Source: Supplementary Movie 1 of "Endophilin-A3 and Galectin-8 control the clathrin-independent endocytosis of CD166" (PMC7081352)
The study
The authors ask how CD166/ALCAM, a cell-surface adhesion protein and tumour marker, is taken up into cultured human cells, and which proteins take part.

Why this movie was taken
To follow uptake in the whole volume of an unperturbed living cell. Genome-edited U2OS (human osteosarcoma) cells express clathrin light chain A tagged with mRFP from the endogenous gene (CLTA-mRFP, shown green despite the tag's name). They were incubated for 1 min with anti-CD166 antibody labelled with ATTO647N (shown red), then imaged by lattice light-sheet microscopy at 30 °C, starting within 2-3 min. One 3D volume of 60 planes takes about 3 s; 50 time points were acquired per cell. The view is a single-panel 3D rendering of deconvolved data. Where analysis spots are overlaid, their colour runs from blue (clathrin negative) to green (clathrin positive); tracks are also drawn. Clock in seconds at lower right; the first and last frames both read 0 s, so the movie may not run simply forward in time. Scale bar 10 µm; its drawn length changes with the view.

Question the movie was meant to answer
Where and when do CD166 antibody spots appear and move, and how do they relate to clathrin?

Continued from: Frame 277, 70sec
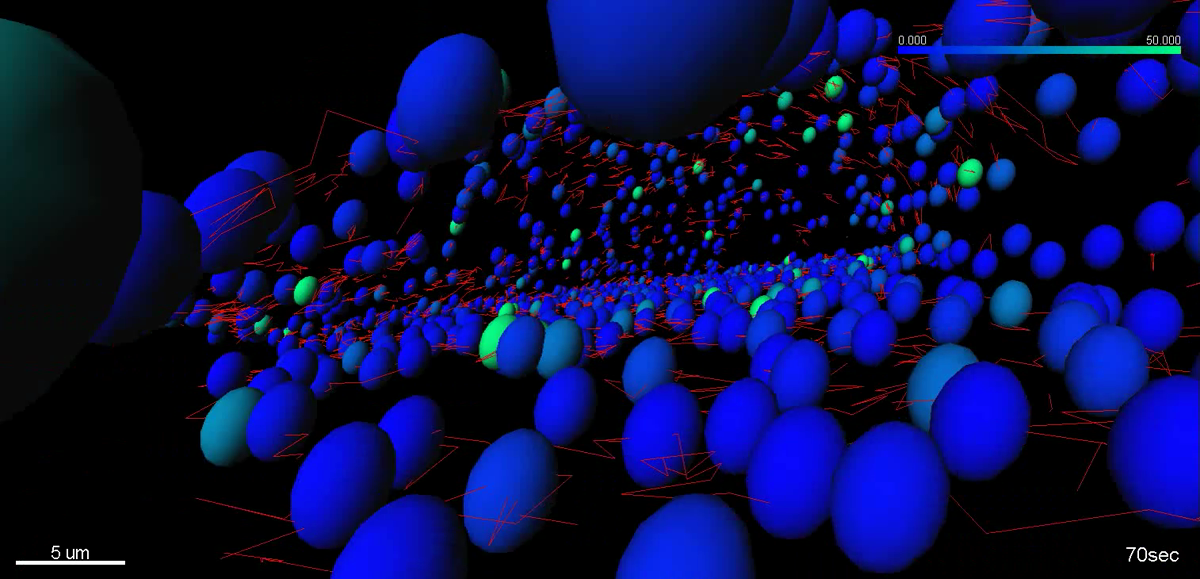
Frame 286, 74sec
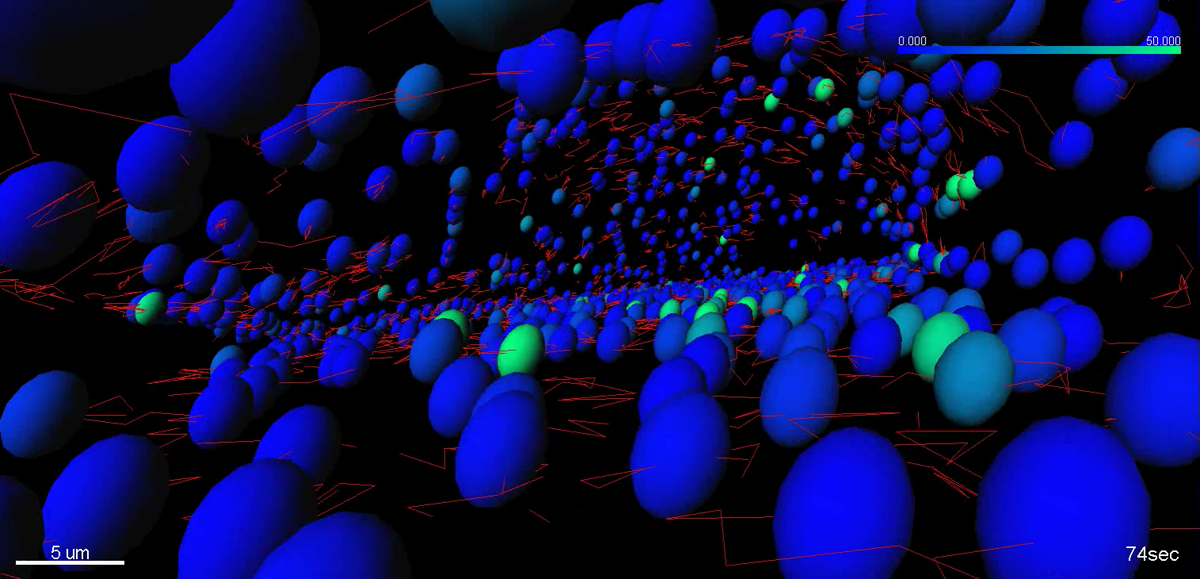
The cell's CD166 foci change abruptly between 71 and 72 s, when a new volume evidently replaces the old one; from 72 to 74 s, foci and scores hold while the view moves. Across that step, a row of mostly clathrin-poor foci near the wall keeps its order and spacing, so some CD166 assemblies stay nearly still for about 3 s without gaining a strong coat signal. That suits surface clusters or tethered carriers.

Elsewhere on the base, neighbours are reshuffled. A strongly positive focus now sits beside an intermediate one where none scored so highly, and the earlier strong positive is no longer in the same arrangement. Clathrin could have been recruited or shed, but coats usually build more slowly, so lateral movement or re-detection and scoring changes are more likely.

The column across the gap persists, but its strongly positive focus is no longer evident. Its persistence favours a stable fold or edge over carriers travelling inward, and no uptake can be identified.

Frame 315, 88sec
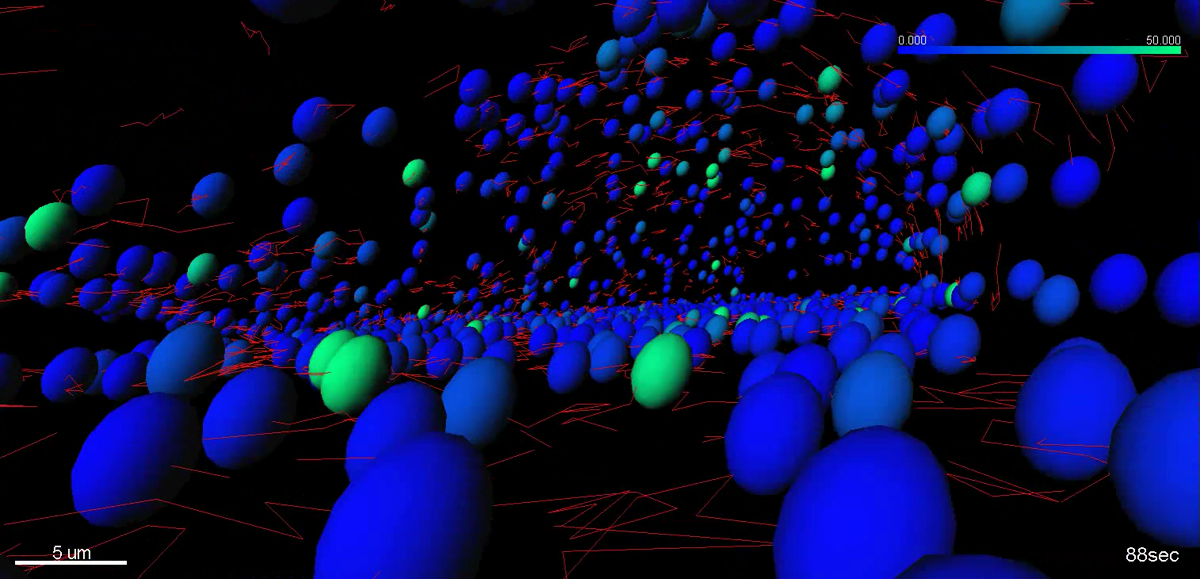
The cell holds some clathrin-poor and some clathrin-loaded CD166 assemblies nearly in place for 14 s, spanning four or five volumes, while other foci turn over. The row near the wall keeps its order and rough spacing without gaining strong clathrin, which suits surface clusters or tethered carriers. Just above it, at the wall's edge, a strongly positive focus is found in nearly the same place throughout, briefly as a pair. If it is one assembly, this is the first association seen to outlast several volumes; coats lasting tens of seconds would fit, but successive foci at one site could look the same.

The base is less constant: the bright pair at 74 s is absent by 77 s, and positives appear elsewhere, probably through movement or re-detection as well as coat turnover.

The column across the gap persists, with strong clathrin within it at 79-84 s and at its top by 86-88 s. This could be upward movement or different foci, and it is not evidence of uptake.

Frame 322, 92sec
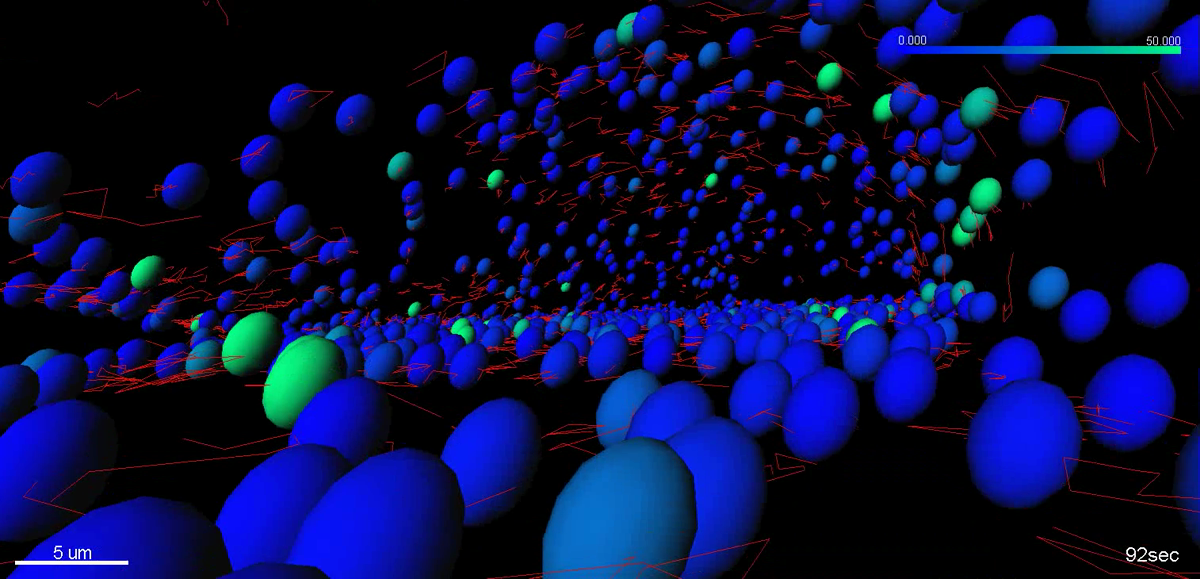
The cell's CD166 foci change in one step, between 89 and 90 s, as a new volume replaces the old one; within 88-89 s and 90-92 s, foci and scores hold. The site at the wall's edge that I followed earlier gains company: one strongly clathrin-positive focus becomes a short chain of three. A region where coats or clathrin-bearing endosomes gather would explain such repeated loading better than one long-lived coat, though separate foci aligned in depth could look the same.

Elsewhere clathrin association falls. Several strong positives on the far dome are no longer evident, the top focus of the column drops to an intermediate score without visibly leaving, and a strong positive on the near base disappears. Uncoating, which takes seconds, could explain the column's drop. These opposite local changes fit a cell-wide scoring shift less well, but one volume cannot exclude re-detection.

The near-wall row largely keeps its place, again suggesting tethered or surface CD166. No inward movement is traceable.

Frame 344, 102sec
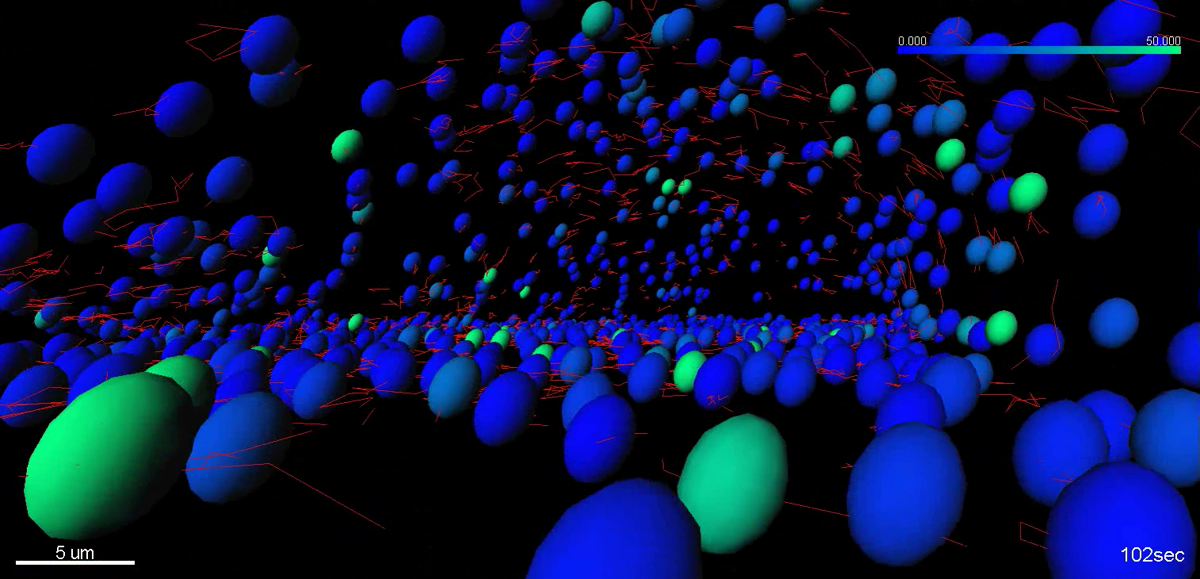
The cell reshuffles its clathrin-bearing CD166 in three steps, as new volumes arrive between 93 and 95, 95 and 96, and 98 and 100 s. Of the two strong positives on the near base, one still appears strong at 102 s, while the site of the other falls from strong through 95 s, to intermediate at 96-98 s, to low by 100 s. A graded fall over a few seconds is what uncoating would give, though a clathrin-poor neighbour taking its place could look the same. A focus beside them goes from low to strong in one volume, and another strong positive near the margin lasts only one; both are too quick for ordinary coat growth, so movement or re-detection is likelier.

The column's top focus regains strong clathrin by 96 s, so its earlier drop was probably not uncoating. The three-focus chain at the wall's edge separates, yet a strong positive remains there, still fitting a clathrin-rich region. No inward movement is traceable.

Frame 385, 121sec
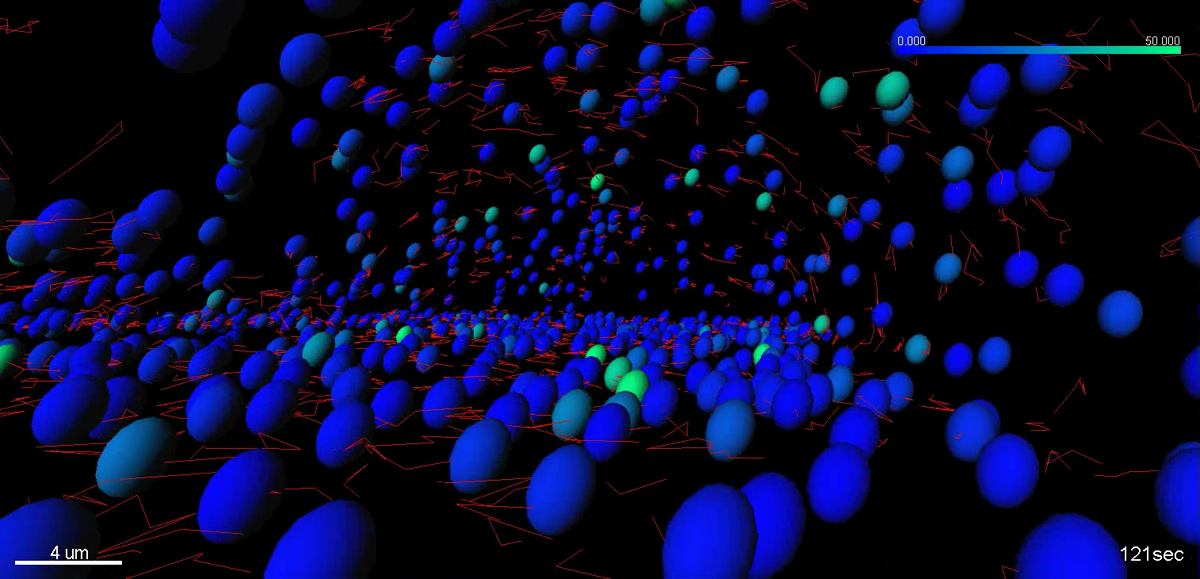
The cell shows its clearest clathrin loss so far at the wall-edge site. A strongly clathrin-positive CD166 focus has been found there in every volume from 70 to 102 s; its score falls below half with the volume arriving at 103 s, stays there for three volumes and is near zero from 111 s, while a CD166 focus remains in place. Some 30 s of strong clathrin and stepwise loss over about 8 s resemble the life of a coat. But an uncoated carrier would usually move off, so exchange between neighbouring foci, or clathrin moving away, could look the same.

Other assemblies also stay nearly in place through these 19 s, about seven volumes, while their scores rise and fall. In a trio beside the wall the middle focus stays clathrin-poor, while its outer neighbour is strong at 102 and 109 s, low at 105 and 112 s, intermediate at 115 s and low again by 118 s. A coat is unlikely to shed and rebuild within one volume, so weak signal, drifting nearby clathrin or exchange is likelier. This weakens my reading of the graded fall on the base as uncoating.

The column persists, its upper foci alternating before all score low at 121 s, which suits a stable fold or tethered CD166. On the near base, a large focus appears strong from 102 to 118 s but is gone at 121 s, through internalisation, uncoating or leaving the view. No inward path is traceable.

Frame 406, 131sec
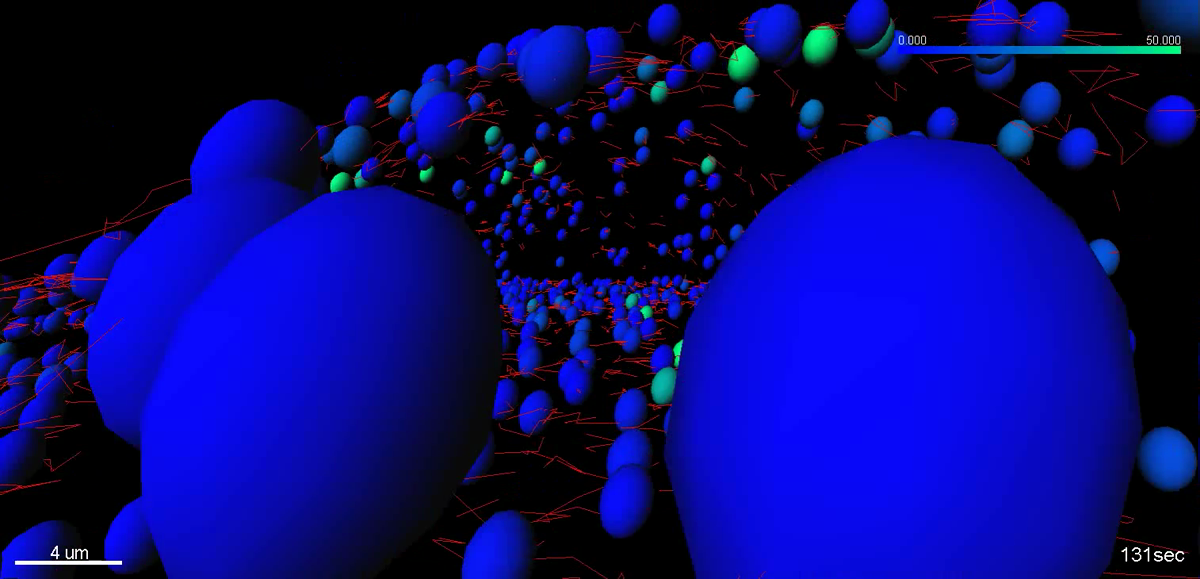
The cell concentrates clathrin-bearing CD166 in one patch of the base for about 8 s, while individual foci in the patch keep changing. The strong pair there at 121 s is joined by several strong neighbours in the next volume, which holds from 124 to 126 s; the group is rearranged at 128 s and weaker by 129 s. Such quick gains are unlikely to be coats growing from scratch. A clathrin-rich area, perhaps one of the long-lived flat plaques known on the attached surface of U2OS cells, would let CD166 drift in and out of range, though re-detection could also shuffle the scores.

By contrast, the trio beside the wall stays nearly in place and mostly clathrin-poor through 129 s, again suggesting surface or tethered CD166.

At 131 s CD166 again lines the arching dome and flat base around a sparse gap. The huge foci are merely close to the viewpoint, not fused vesicles, and they hide much of the base, so neither coat loss nor uptake can be judged there.

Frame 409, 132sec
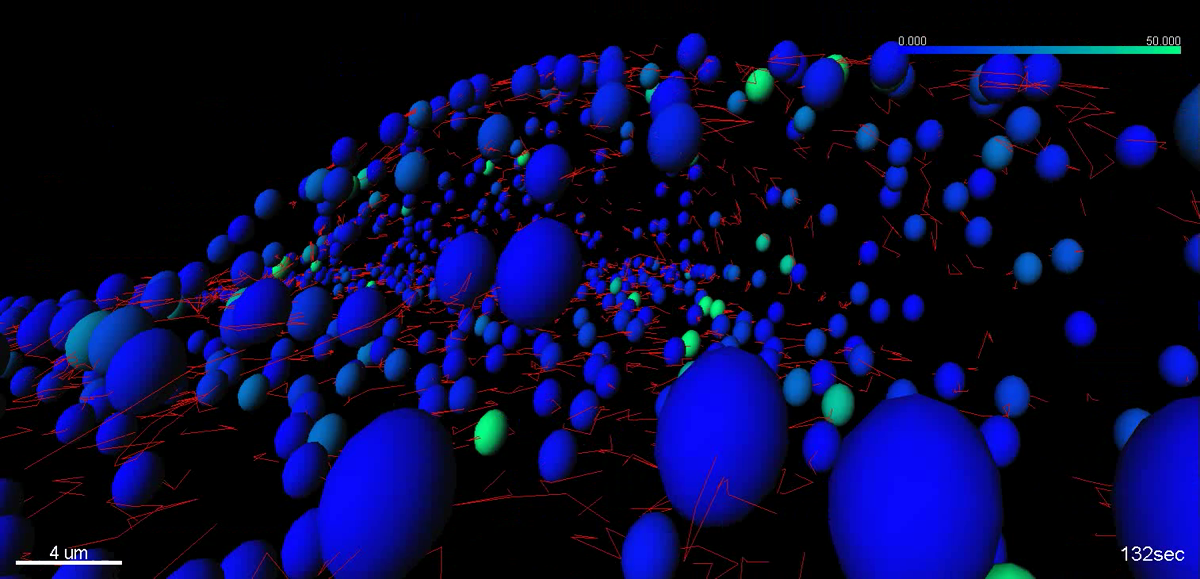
The cell shows no resolvable change in its CD166 over this second, which is within about one volume. On the dome crest, what look like the same two strongly clathrin-positive foci keep their scores and neighbours as the viewpoint retreats. The clathrin-bearing foci now visible on the base were therefore probably hidden rather than newly coated.

The wider view shows CD166 following the dome down to the thin margin, where it meets the dense basal sheet. Most foci are clathrin-poor, with a few strong positives singly on the near base and in a short cluster further in. That cluster may belong to the clathrin-rich patch noted earlier, but the changed angle prevents a firm match.

Tracks on the base stay flat, whereas those among the sparse foci between dome and base are short and bent in several directions. Motion along a sloping wall, confined internal carriers or poorer localisation in depth could each explain this, and none shows inward transport.

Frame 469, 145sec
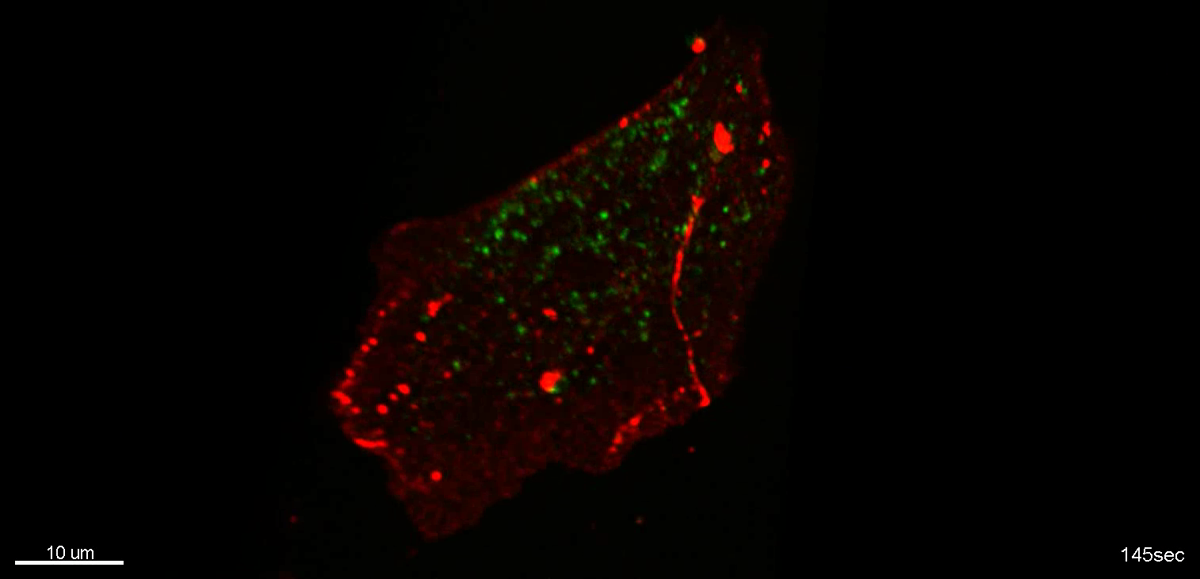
The cell ends this stretch with its CD166 arranged much as at the start, but with less clathrin signal: after more than two minutes, the antibody has not visibly gathered into a central pool. At 136-138 s its foci cover the whole footprint, and only about 3% score strongly for clathrin, mainly in the clathrin-rich half, against about 6% in the comparable view at 15-17 s. The fluorescence, back by 140 s, shows why: clathrin puncta still fill the middle and the long straight edge, but at about half their early brightness. CD166 has hardly dimmed, and it still faintly outlines the cell and brightens along the margin and the clathrin-poor end. The lower scores therefore need not mean that CD166 has left coats.

The large clusters and beaded strand have survived, and the strand keeps its bends and a small side bump from 140 to 145 s. Such stability favours a membrane fold or fibre over an endocytic tubule, which would usually break up sooner. Clathrin now lies beside the large central cluster more than throughout it. The unchanged overall CD166 pattern cannot exclude small-scale uptake, because new carriers could remain just beneath the membrane.

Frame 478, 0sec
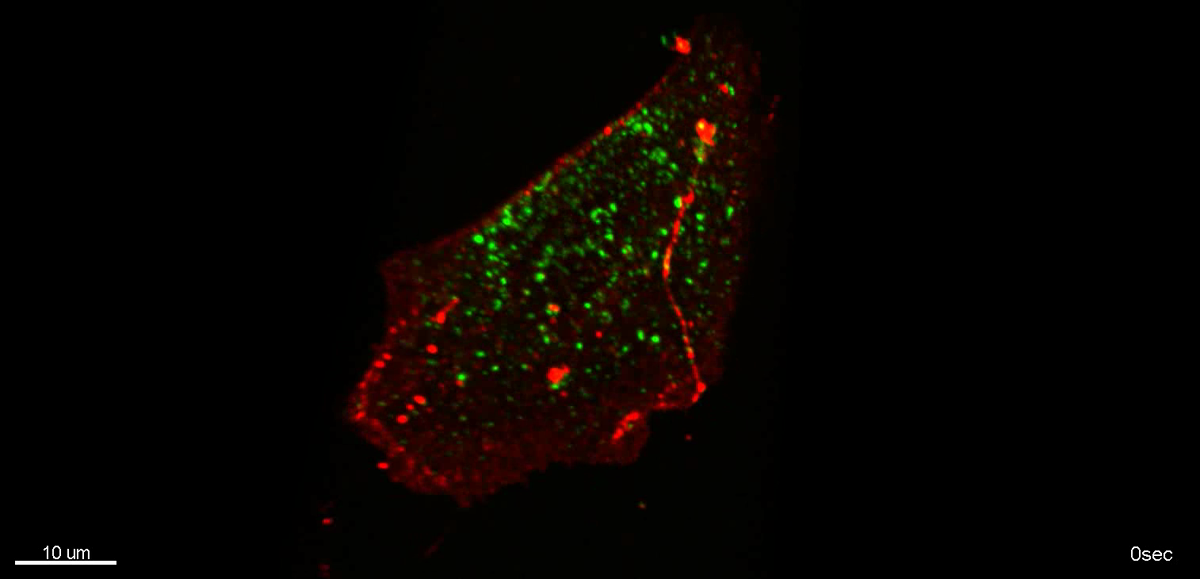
The clock has returned to 0 s, so this is the pulse-labelled cell at the start again, and the true order runs from this state to the end of the recording. The viewpoint is almost unchanged across the jump, so the two ends can be compared directly. The cell keeps its CD166 landmarks: the large clusters and the strand are present at both ends. The strand keeps its overall course, with its upper half within about 0.2 µm and its lower half displaced by up to about 1 µm, as an anchored but flexible fold or fibre might be.

Clathrin differs more. At the start it is about twice as bright throughout the middle, including short arcs that could be clustered coats or clathrin on endosomes. The later dimming is cell-wide while CD166 stays almost as bright, so mRFP bleaching is likelier than coat loss, and it would also depress late clathrin scores. The small central cluster, the upper cluster and part of the strand overlap clathrin more visibly at 0 s, when that signal is stronger.

The cell also reshapes its edge. Over about 146 s the clathrin-poor end and the margin beyond the strand move out by roughly 2 µm, while a small lobe near the strand's foot draws back by more than 1 µm. That suits ordinary lamellipodial protrusion and retraction. Comparing endpoints cannot reveal individual uptake events.

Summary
CD166 is an adhesion protein whose surface level depends partly on endocytosis. Clathrin coats, which normally build over tens of seconds, are one way in; other carriers form without them. At 0 s, after the antibody pulse, CD166 outlines this cell faintly, with bright clusters and a beaded strand, while clathrin fills the middle and one long edge. From about 9 s, analysis spots reveal about 700 dim CD166 foci, mostly clathrin-poor. Side views (38 s, 65-74 s) place most along a dome and flat base around a sparse space, probably partly nucleus, so most antibody is likely in or just beneath the plasma membrane. From 74 to 121 s some foci stay nearly in place while others turn over, and many clathrin scores change within one 3 s volume, too fast for ordinary coat growth. By 145 s CD166 has not gathered centrally, and the clusters and strand persist. Clathrin has dimmed to about half, probably from bleaching, and parts of the margin have moved out by about 2 µm. The clock then returns to 0 s.

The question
Partly. Where: CD166 foci lie on dome, base and margins, with few between (38, 70, 102 s). When: they are present throughout the spot display, so their first formation is not seen. How they move: tracks are mostly short, crooked and parallel to the membrane, though some could be mislinked. Clathrin: only about 3-8% of resolvable foci score strongly in any one volume, on dome, base and margins. That share swings between volumes and falls from about 6% at 15 s to 3% at 138 s, which bleaching alone could cause. A large clathrin-independent population would fit, and other work finds CD166 uptake driven by endophilin-A3 and galectin-8 without clathrin (PMC13102394), but this movie does not prove it, because coats are transient and many foci may still be at the surface. No focus can be followed inward, so the movie does not show which route takes CD166 in.

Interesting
One CD166 site at the wall's edge scores strongly for clathrin in eleven successive volumes (70-102 s), drops below half at 103 s and is near zero from 111 s, while CD166 remains. This resembles a coat's life, yet no carrier leaves. Elsewhere scores rise and fall at nearly fixed sites (the trio, 102-121 s), and strong foci gather in one basal patch (121-129 s). Clathrin plaques, abundant in U2OS cells (PMC10225744), or endosomes could explain this; so could detection noise. Low confidence. Faster imaging with AP2 and dynamin markers, plus randomised-position controls, would help.

The CD166 strand keeps its course from 0 to 145 s, its lower half shifting by up to about 1 µm, and partly overlaps clathrin. Its stability favours a fold or fibre over an endocytic tubule; moderate confidence. A membrane dye, an actin marker and a surface acid wash or quencher would tell surface from internal CD166, and electron microscopy would show its form.

CD166 is enriched at the clathrin-poor end and margin (0 and 145 s), where the edge also moves out. CD166 might be held there by actin-linked adhesion, or membrane might simply be stacked at thin edges. The pattern is clear in this one cell; the cause is a guess. Normalising to a membrane dye, comparing monovalent Fab fragments and perturbing actin would test it.

